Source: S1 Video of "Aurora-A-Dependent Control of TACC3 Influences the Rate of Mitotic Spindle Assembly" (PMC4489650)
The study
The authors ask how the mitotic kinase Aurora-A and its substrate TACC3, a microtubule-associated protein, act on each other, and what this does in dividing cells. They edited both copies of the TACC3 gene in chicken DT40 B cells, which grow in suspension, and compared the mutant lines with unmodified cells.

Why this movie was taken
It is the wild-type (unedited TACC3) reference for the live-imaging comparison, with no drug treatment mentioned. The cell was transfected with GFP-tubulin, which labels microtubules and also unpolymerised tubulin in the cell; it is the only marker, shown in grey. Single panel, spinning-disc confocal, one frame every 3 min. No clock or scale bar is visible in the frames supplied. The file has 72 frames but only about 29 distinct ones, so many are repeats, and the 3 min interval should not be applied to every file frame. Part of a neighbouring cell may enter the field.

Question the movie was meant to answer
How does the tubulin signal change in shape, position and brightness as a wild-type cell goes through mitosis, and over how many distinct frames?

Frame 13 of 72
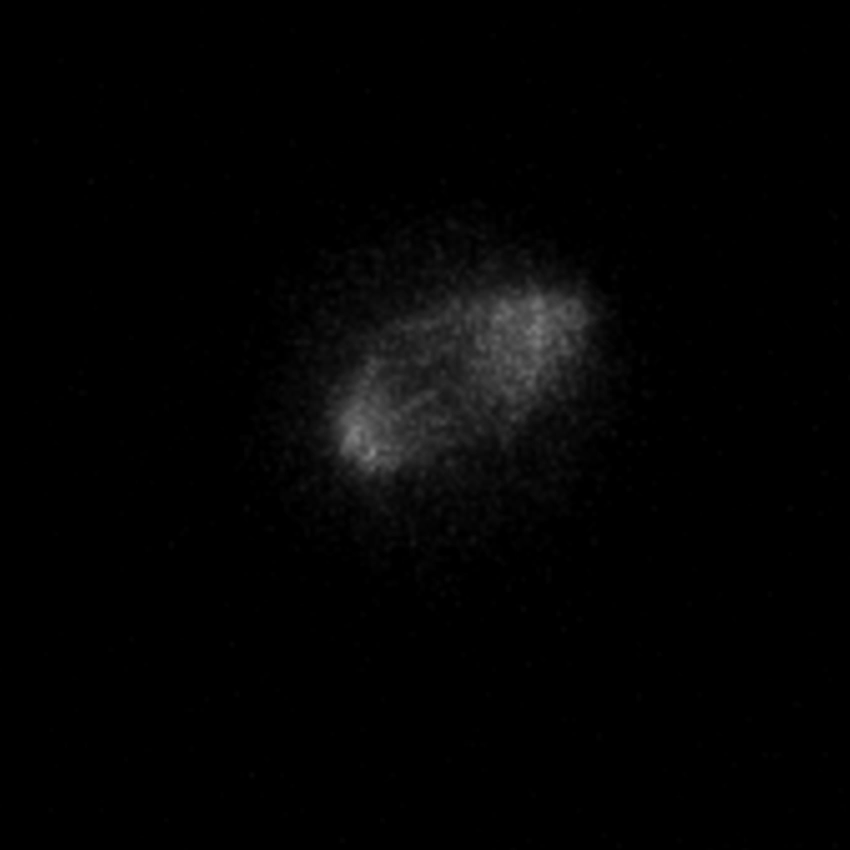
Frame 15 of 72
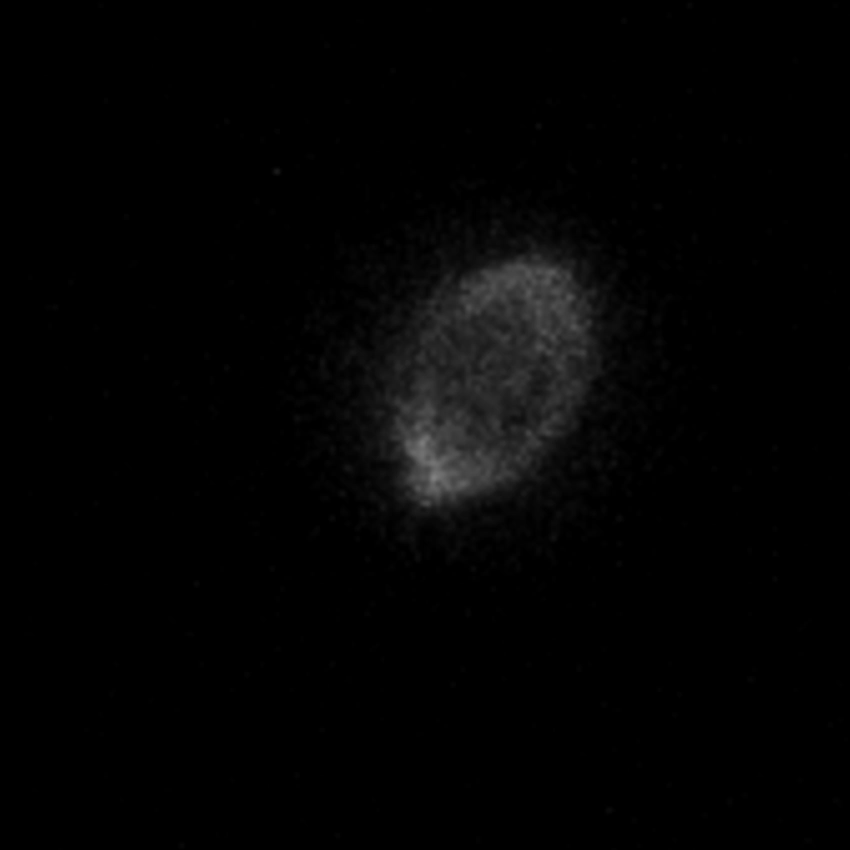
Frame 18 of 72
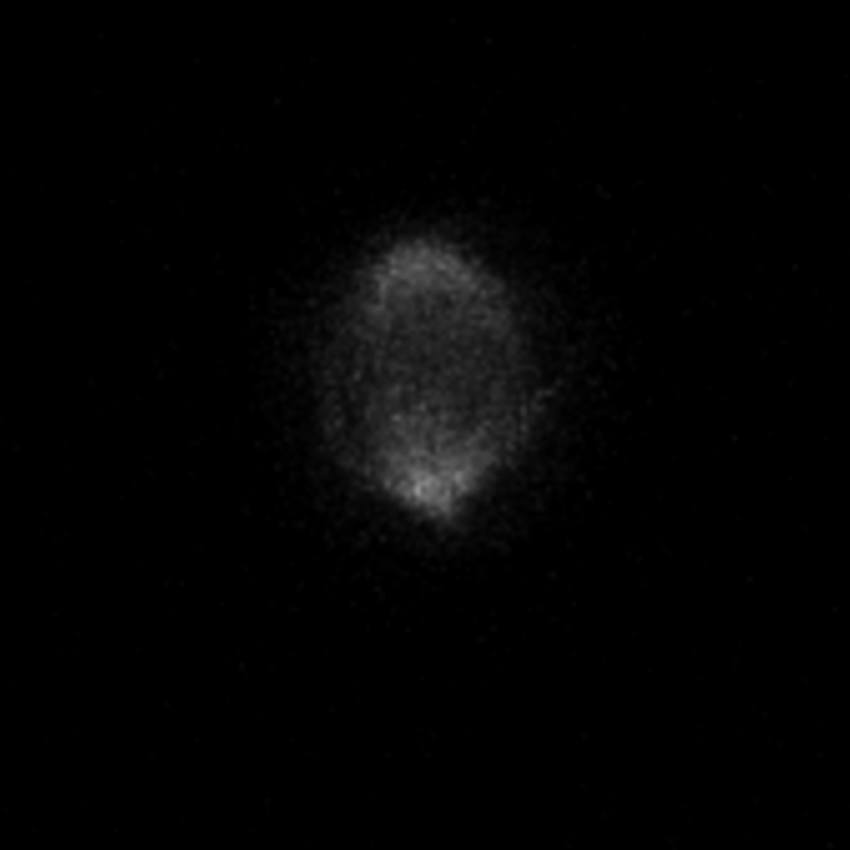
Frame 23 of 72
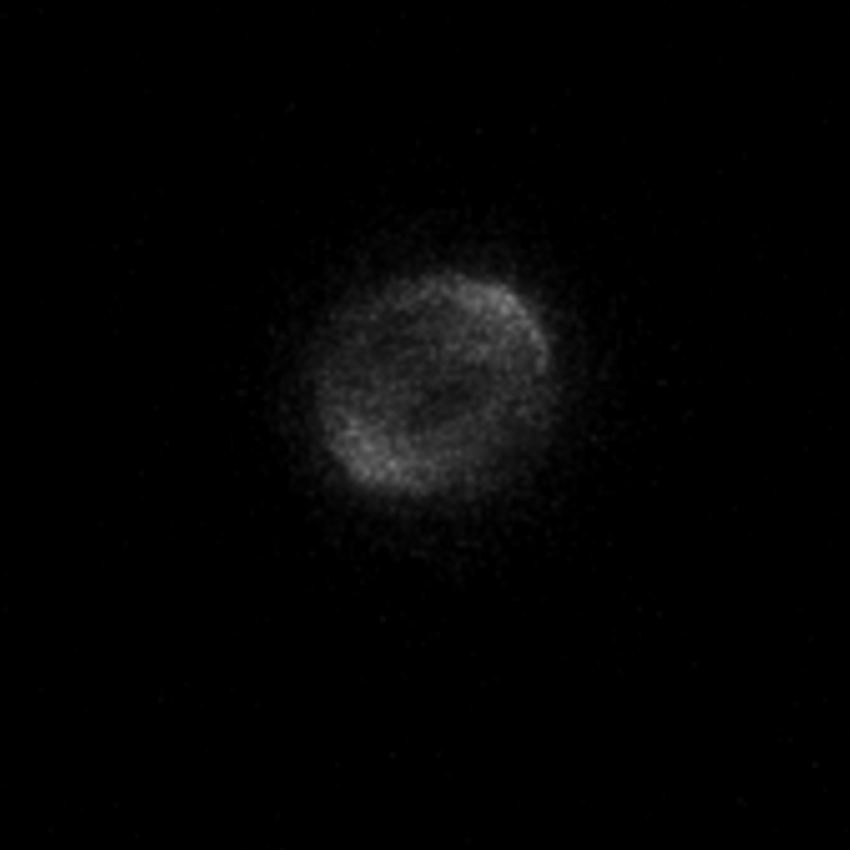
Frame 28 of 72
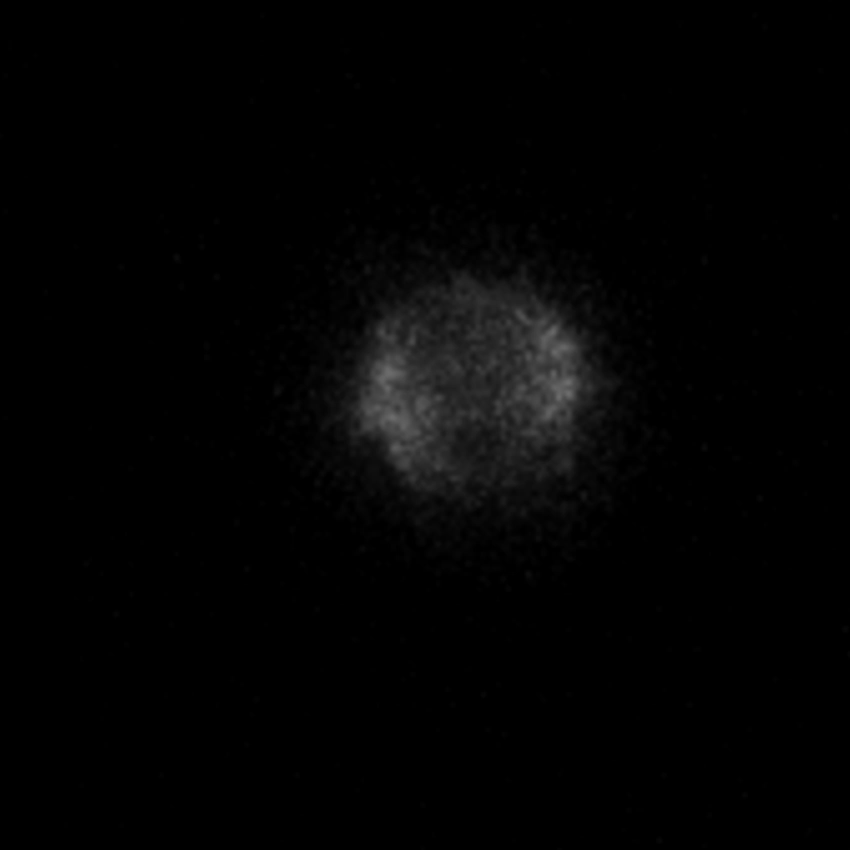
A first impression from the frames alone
Spindle region behaves like a compartment that gathers nearly all the tubulin, then releases it in one step. In the frames, a smooth-edged oval, grainy and mostly without resolvable fibres, holds most of the cell's tubulin from frame 15 to frame 28. The surrounding cytoplasm is almost empty and no astral fibres are resolved. By frame 31 the interior has fallen to the level of the cytoplasm and the cortex-near cytoplasm is bright again. In some invertebrate cells, membranes around the spindle are known to help concentrate soluble tubulin. Inference: part of this signal may be unpolymerised tubulin held in a spindle domain, released when the domain opens at anaphase. The simpler reading is a dense array of unresolved microtubules that disassembles. The movie cannot separate these because GFP-tubulin reports both pools.

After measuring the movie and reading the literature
Bright oval looks like an ordinary mitotic spindle
The bright oval is best read as the ordinary mitotic spindle: it holds roughly half, not nearly all, of this cell's tubulin signal and fades within one 3-minute interval at anaphase, but the movie cannot tell free tubulin from microtubules.

The tests that would settle the compartment claim cannot be run on this movie: there is no membrane marker, no label that separates free tubulin from microtubules, and no drug added at metaphase. What follows concerns one wild-type cell and three mutant cells.

When a cell enters mitosis, its interphase microtubules dissolve and the tubulin is rebuilt into a spindle, which is dismantled from anaphase onwards. The first reader asked whether the bright oval here is instead a compartment that collects tubulin and then opens.

The oval is real, in 6 of 6 distinct frames from 15 to 28. Over the next 3-min interval the poles go from 166 to 372 px apart and mid-spindle signal falls 71%. A drop also occurs in the other three movies, by 52, 41 and only 24%, so near-complete clearing is seen in two of four cells.

Two parts of the description do not hold. 'Nearly all the tubulin' is too strong: dim signal is clipped to zero in this file, a halo appears at high gain, and a rough volume estimate gives 51-65%, or 40-56% allowing for assumed clipping; the other cells average 37-42%. 'Cytoplasm bright again' depends on where it is measured: one mask gives a rise, but beside the former spindle the signal falls from 14.3 to 8.5. A change of focus may contribute. Loss from the spindle is seen; release into the cytoplasm is inferred.

The compartment is not supported. The bright region follows the poles, splits into foci in a multipolar cell and is bundled in S4, where fibres remain at anaphase. Fixed spindles in the paper are fibrous. In Figure 8A, 4 of 4 printed nocodazole-treated cells show diffuse tubulin and no oval. Those are fixed, unquantified examples without a prior spindle, so they argue against a compartment without excluding one.

Some measurements do not help my reading. Enrichment beside the spindle is as low as 1.7-2.1 fold in S3, within or near the 1.2-2 fold reported for free tubulin in worm and fly, so size alone cannot decide. S1 resolves no fibres, and my orientation test was unreliable.

The paper prints what appears to be this cell in Fig 7B and, in the passages read, does not discuss tubulin partition. I judge this ordinary spindle assembly and disassembly, with the empty-looking cytoplasm exaggerated by display clipping. A small hidden excess of free tubulin remains possible and untested.

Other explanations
(a) Free tubulin held in a spindle domain and opened at anaphase: about 3% as main source, 10% as minor contributor. For: worm and fly precedents of 1.2-2 fold. The size of the enrichment does NOT exclude it: beside the spindle it is only 1.7-2.1 fold in S3 and 2.6-3.7 in S1. Against: Fig 8A (4 of 4 cells); pole-following and multipolar shape; only a partial drop in S4. Before spindle assembly the nuclear area is not above the cytoplasm in 13 of 14 frames (ratio 0.16-0.88) and 1.04 in the other (S2 frame 4), but 3 min could miss a brief excess. Lamin B: 0 of 100 cells with condensed chromosomes had an intact envelope (S9C), which does not test ER membranes.
(b) Display clipping: shown to exaggerate the empty cytoplasm in S1; not the cause of the bright region, which is present in unclipped S3 and S4.
(c) Focus or plane change: cell edge is soft in frames 10-28, sharp in 31; about 40% as a contributor, and could explain why cytoplasm readings conflict.
(d) Bleaching: cannot explain a 24-71% local loss with total change of -9 to +4%.

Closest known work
PMC11222656 (opened, passages): nearest to the claim. C. elegans oocytes; soluble tubulin 1.2-fold concentrated in the nuclear volume under nocodazole, enclosed by ER in metaphase; cites 1.5-2 fold in Drosophila and C. elegans mitosis. Same idea; it used nocodazole and an ER marker, absent here, and concerns other animals. PMC5778756 (opened, passages): HeLa under nocodazole; peripheral tubulin falls 18% as the nuclear barrier is lost, read as dilution. Nearest vertebrate test; no spindle compartment claimed in the passages read. PMC4489650 (source, opened, passages and figures). PMC6003134 and PMC4114980: search listings only, not opened. Left as new: nothing shown; only the untested idea that a vertebrate somatic cell has a similar domain.

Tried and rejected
My earlier arguments that the enrichment is too large for free tubulin, and that the cytoplasm brightens as the spindle empties, were withdrawn: both depend on the mask. Fibre orientation: uninformative, positive control variable. 3D budget: assumes axial symmetry and one optical plane; S4 frame 15 and S1 frame 10 segment poorly. Automatic pole finding is unreliable where implausible (S3 frames 29, 31, 34; S2 15; S4 31-33), so the S3 pre-anaphase value may be off; its frame 28 gives 31.4. Comparing genotypes was dropped: clipping differs and there is one cell each. Three searches for vertebrate soluble-tubulin enrichment found no vertebrate spindle compartment.

